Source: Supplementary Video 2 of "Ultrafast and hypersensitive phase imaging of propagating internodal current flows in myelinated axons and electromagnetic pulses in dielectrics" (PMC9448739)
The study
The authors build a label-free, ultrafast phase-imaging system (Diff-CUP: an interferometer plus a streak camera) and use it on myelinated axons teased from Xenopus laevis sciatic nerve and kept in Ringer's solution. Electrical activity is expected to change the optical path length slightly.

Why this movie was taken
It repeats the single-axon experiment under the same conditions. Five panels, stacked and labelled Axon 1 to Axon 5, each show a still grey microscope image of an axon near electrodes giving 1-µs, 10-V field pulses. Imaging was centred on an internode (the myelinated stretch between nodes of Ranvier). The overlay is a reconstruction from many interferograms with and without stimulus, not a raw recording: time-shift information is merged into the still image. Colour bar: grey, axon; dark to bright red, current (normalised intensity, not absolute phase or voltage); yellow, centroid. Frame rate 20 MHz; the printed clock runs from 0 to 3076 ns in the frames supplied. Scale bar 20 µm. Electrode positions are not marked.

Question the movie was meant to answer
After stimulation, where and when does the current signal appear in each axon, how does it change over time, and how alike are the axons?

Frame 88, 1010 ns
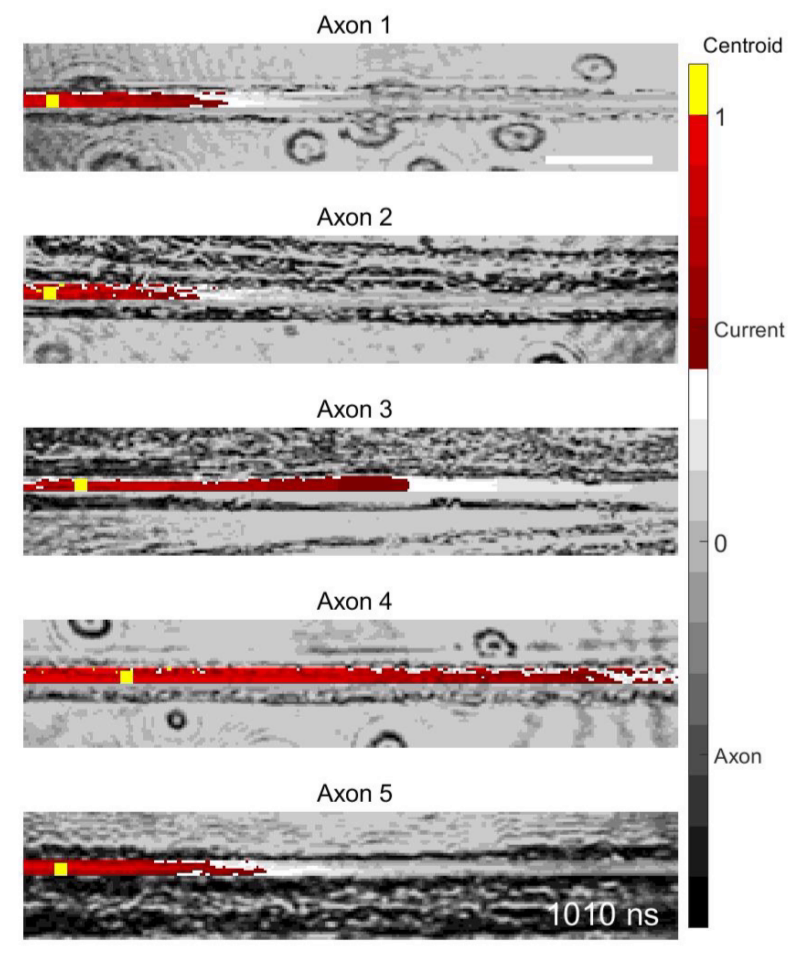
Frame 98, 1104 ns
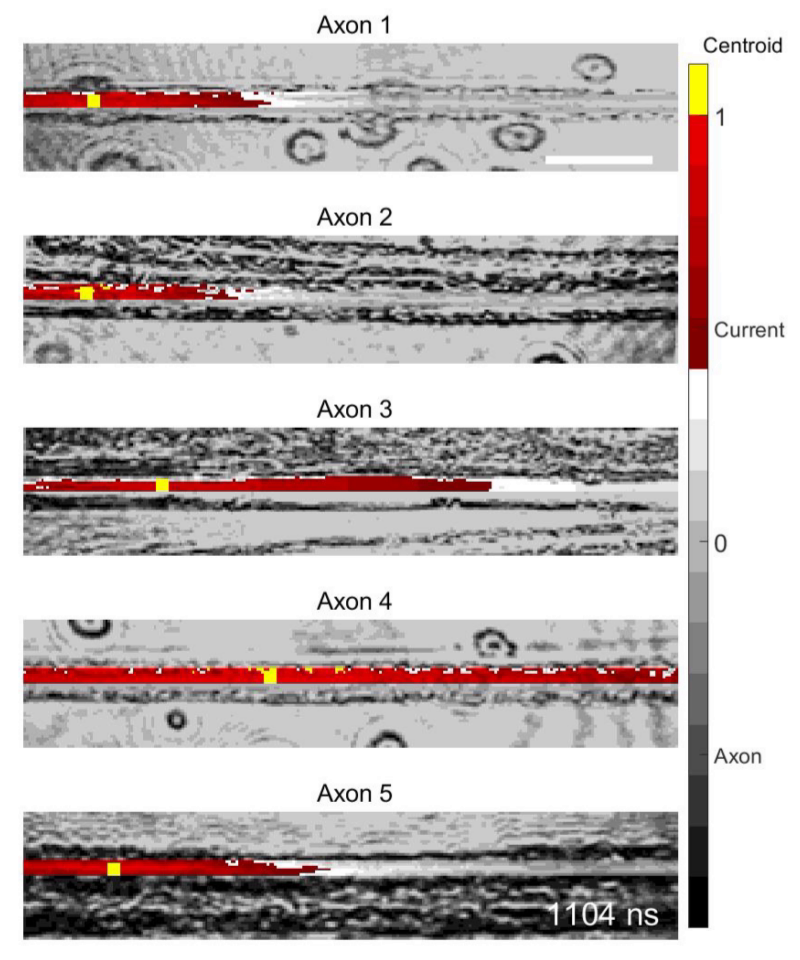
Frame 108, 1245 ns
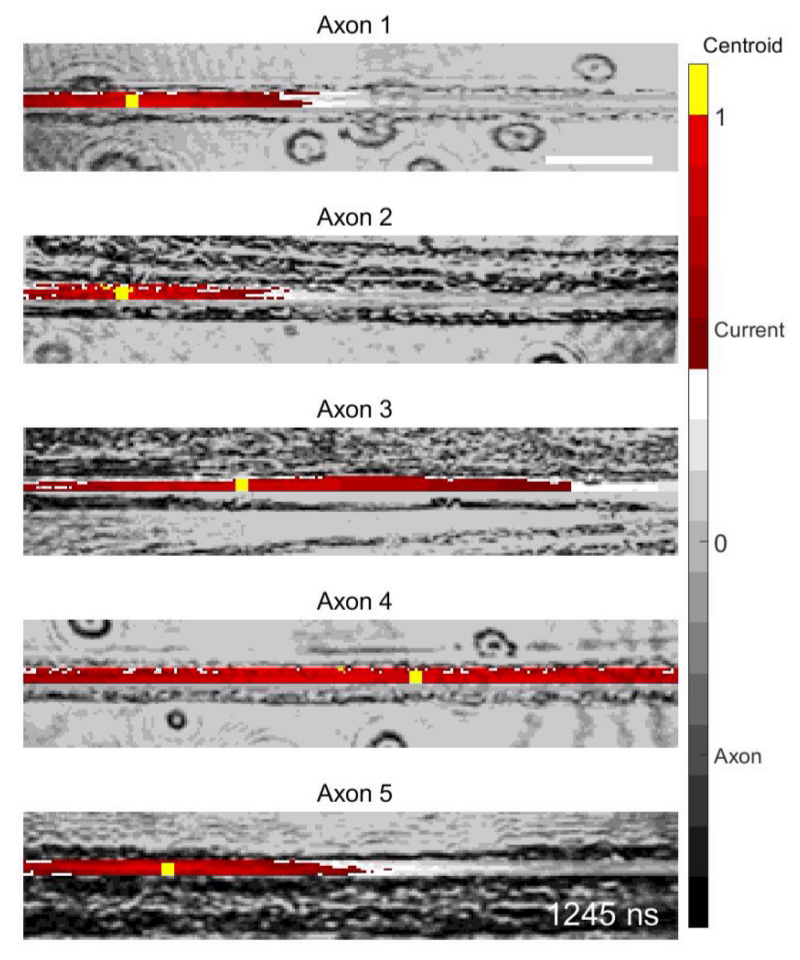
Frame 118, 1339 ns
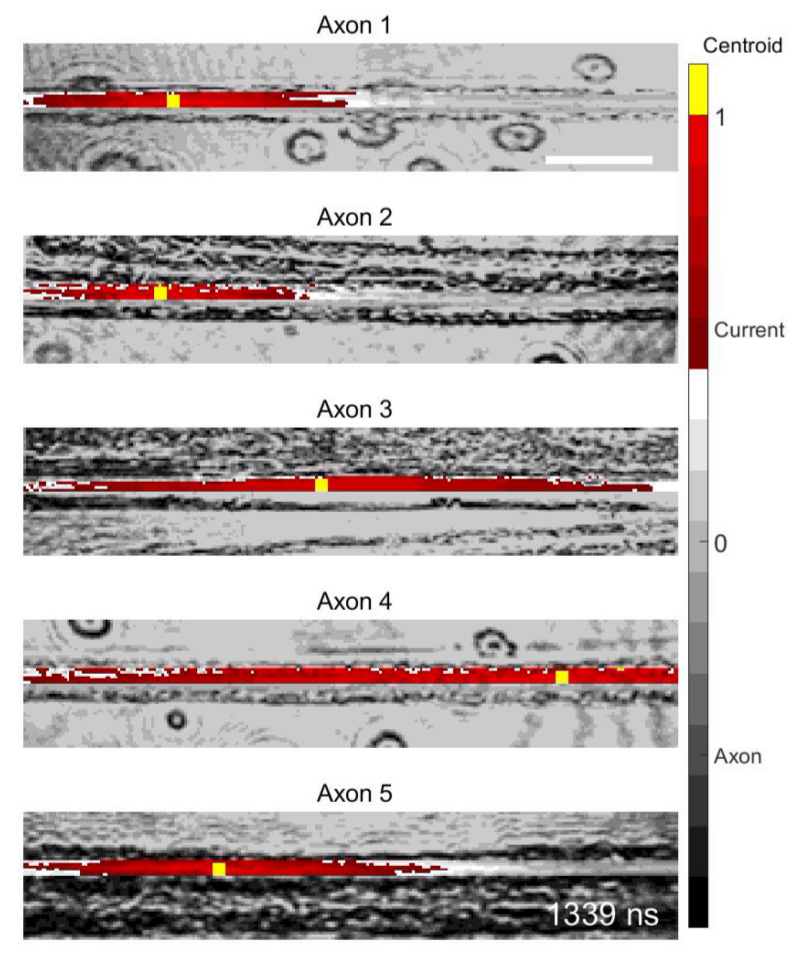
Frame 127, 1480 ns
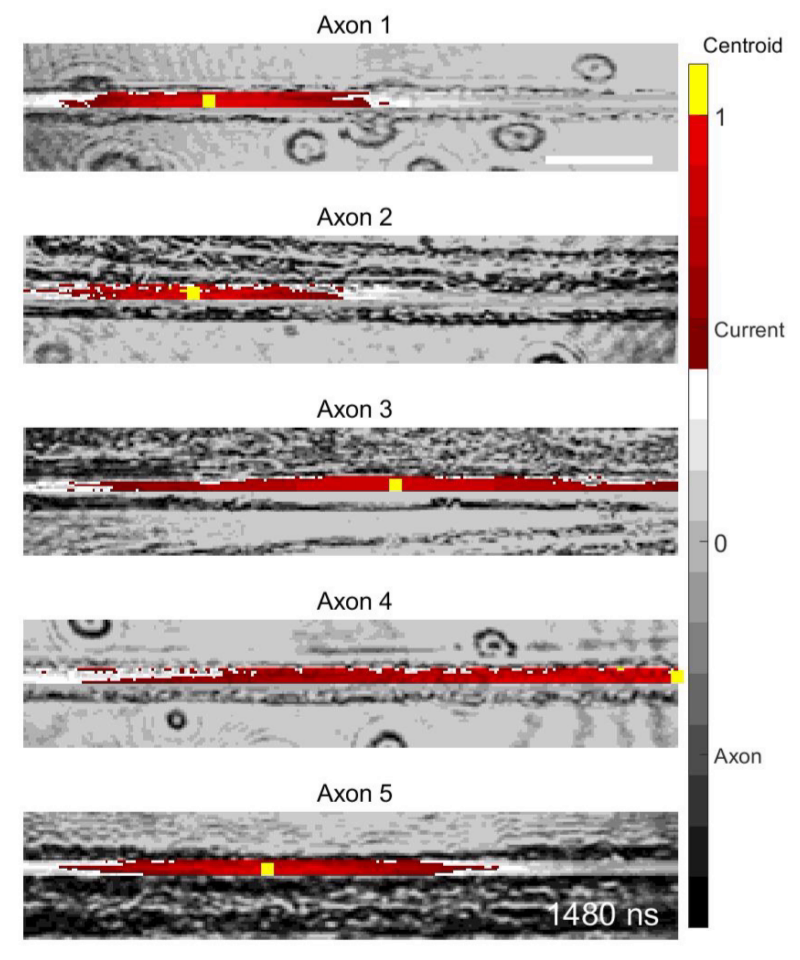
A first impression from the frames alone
Microsecond current crosses the internode as a travelling pulse faster than the usual frog action potential. Seen: in every fibre a rise, crest and fall travel one way along the core, at about 59 m/s (Axon 2), 65 (1), 85 (5), 130 (3) and 230 (4). Known: frog myelinated fibres usually conduct action potentials overall at tens of m/s, with much of the delay at nodes, and nodal sodium channels usually gate over tens to hundreds of microseconds. Inference: this may be the rarely resolved internodal step, in which current driven into the axoplasm charges axolemma and myelin segment by segment. The reconstruction merges time shifts into a still image, so the delay needs confirming in unmerged data.

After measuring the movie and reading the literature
The moving nerve pulse is the paper's headline
The pulse gliding along each of five frog nerve fibres is the paper's own main result, and in this movie it behaves like one fixed shape drawn moving at the single fitted speed the authors list for that fibre, so the movie adds no independent evidence that the current really travels.

The tests that would show a real internodal wave (raw peak timing, toxin, swapped electrodes, dead fibres) cannot be run on these files, so the delay itself stays untested.

In 5 of 5 fibres a red crest appears at the left and glides right along the core. I confirm the reader's speeds: 65, 59, 130, 234 and 85 m/s for Axons 1 to 5.

This is the paper's headline result. The title and abstract announce passive internodal current flow at about 100 m/s, and the text gives the reason the reader inferred: the current is timed before it crosses a node, so it outruns the 31 m/s compound action potential. Supplementary Fig. 11c lists 61.6, 55.9, 123.3, 225 and 80.4 m/s. My values are 4-6% higher in 5 of 5, and come within about 2% if each 47-ns clock step is the 50 ns of a 20-MHz camera.

The movie is therefore not independent evidence for propagation. In 5 of 5 the crest holds its speed to about one pixel and enters at the same frame, and 23 of 25 sampled positions stay red for a similar time. The experimental panel of Video 1 also keeps constant speed, whereas the simulated current beside it slows more than twofold and broadens at least threefold. My simplified passive cable also slows, weakens and spreads, though neither parameter set gave the measured speeds. Methods say time-shift information was merged into the still image after Gaussian template matching. I infer one template translated at one fitted speed per fibre. Against a perfect template, brightness varies with place, one time course is flat, and edge slopes differ in three axons.

The underlying delay must be judged from the plotted traces. Signal windows were chosen for 'correct temporal shifts that matched the simulated and reported speeds', so agreement is partly built in. In 3 of 3 enlarged rows the main peak shows no clear shift across segments, though the first trough in row 1 does follow the slanted guide. The one published fit has six points; read by eye its slope is non-zero (p about 0.017), with 67 m/s carrying a 95% interval of about 39-231 m/s. These eye readings of small plots, not assignable to Axons 1-5, are a caution and not a refutation.

The observation stands as a description of the display. Its biology is the authors' own claim; internodal charging itself is known from slower mammalian recordings. I score this low: already reported, with a warning that uniform motion in this movie is not fresh data.

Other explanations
1. Passive internodal current spread seen directly in the movie (about 0.05 for the movie; about 0.3-0.4 that a real delay of this order underlies the fits). For: stimulus and no-stimulus traces are plotted, and the order of magnitude lies between two cable estimates. Against: my single-cable model over 120 µm with a 1-µs pulse slows, weakens and broadens: low textbook myelin capacitance about 1300 m/s, attenuation to 0.53, FWHM 1.3 to 3.4 µs; the paper's myelin value about 24 m/s, local speed 57 to 15 m/s, attenuation to 0.14 (simplified, lumped geometry, neither setting reproduces the measured speeds). The authors' simulation also slows and broadens.
2. Small or zero real delay, slopes from noise plus selection (about 0.5; judgement). For: signal regions were 'identified by the similar shape of the peaks with correct temporal shifts that matched the simulated and reported speeds', which is circular. In 3 of 3 stimulus plots enlarged (Supplementary Fig. 11a rows 1, 3, 4) the main peak shows no clear shift from segment 1 to 8 by eye, while the dashed lines slant. Against: in row 1 the first trough does come later in segment 8 than in segment 1, as the guide line shows; the one published fit, read by eye, has a non-zero slope (p about 0.017; 67 m/s, 95% interval 39-231; without the first point 111 m/s, p about 0.04). Row 2 was seen only at lower zoom. Rows cannot be mapped to Axons 1-5.
3. Action potential (under 0.05): 1-3 µs is too brief (established knowledge), and the compound action potential peaks near 0.7 ms.
4. Electrode field, vibration or heating artefact: not excluded; I found no toxin, dead-axon or Ringer-only control in the passages read.

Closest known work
PMC9448739 (opened; source paper): same finding, same axons, same speeds, same explanation. Nothing biological is left as new; what remains is a caution about the movie. PMC6978798, Cohen et al. 2020 (opened in passages): nearest independent work; double-cable internodal charging recorded with dyes and modelled in mammalian cortical axons, internodal onset lagging nodes by about 100-200 µs, latency decelerating and accelerating within each internode. Same idea of internodal charging; different species, method and a far slower, non-uniform time course. PMC7351862 (abstract only, a check, not opened): says cable theory gives 1-3 m/s and proposes a wave mechanism at 100-300 m/s; theory only.

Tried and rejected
Looked for slowing or progressive broadening of the centroid and red width along the internode: none consistent across the five axons, although the same measurement found both in the simulation panel. Brightness varies with place but does not fall steadily. Looked for axon-specific start time: none. Red-edge slopes were noisy (rms 7-31 px), so the centroid was used. Searches for independent replication of internodal current imaging found only the source paper; the search covers open papers only. Checks failed on software errors and were rerun.

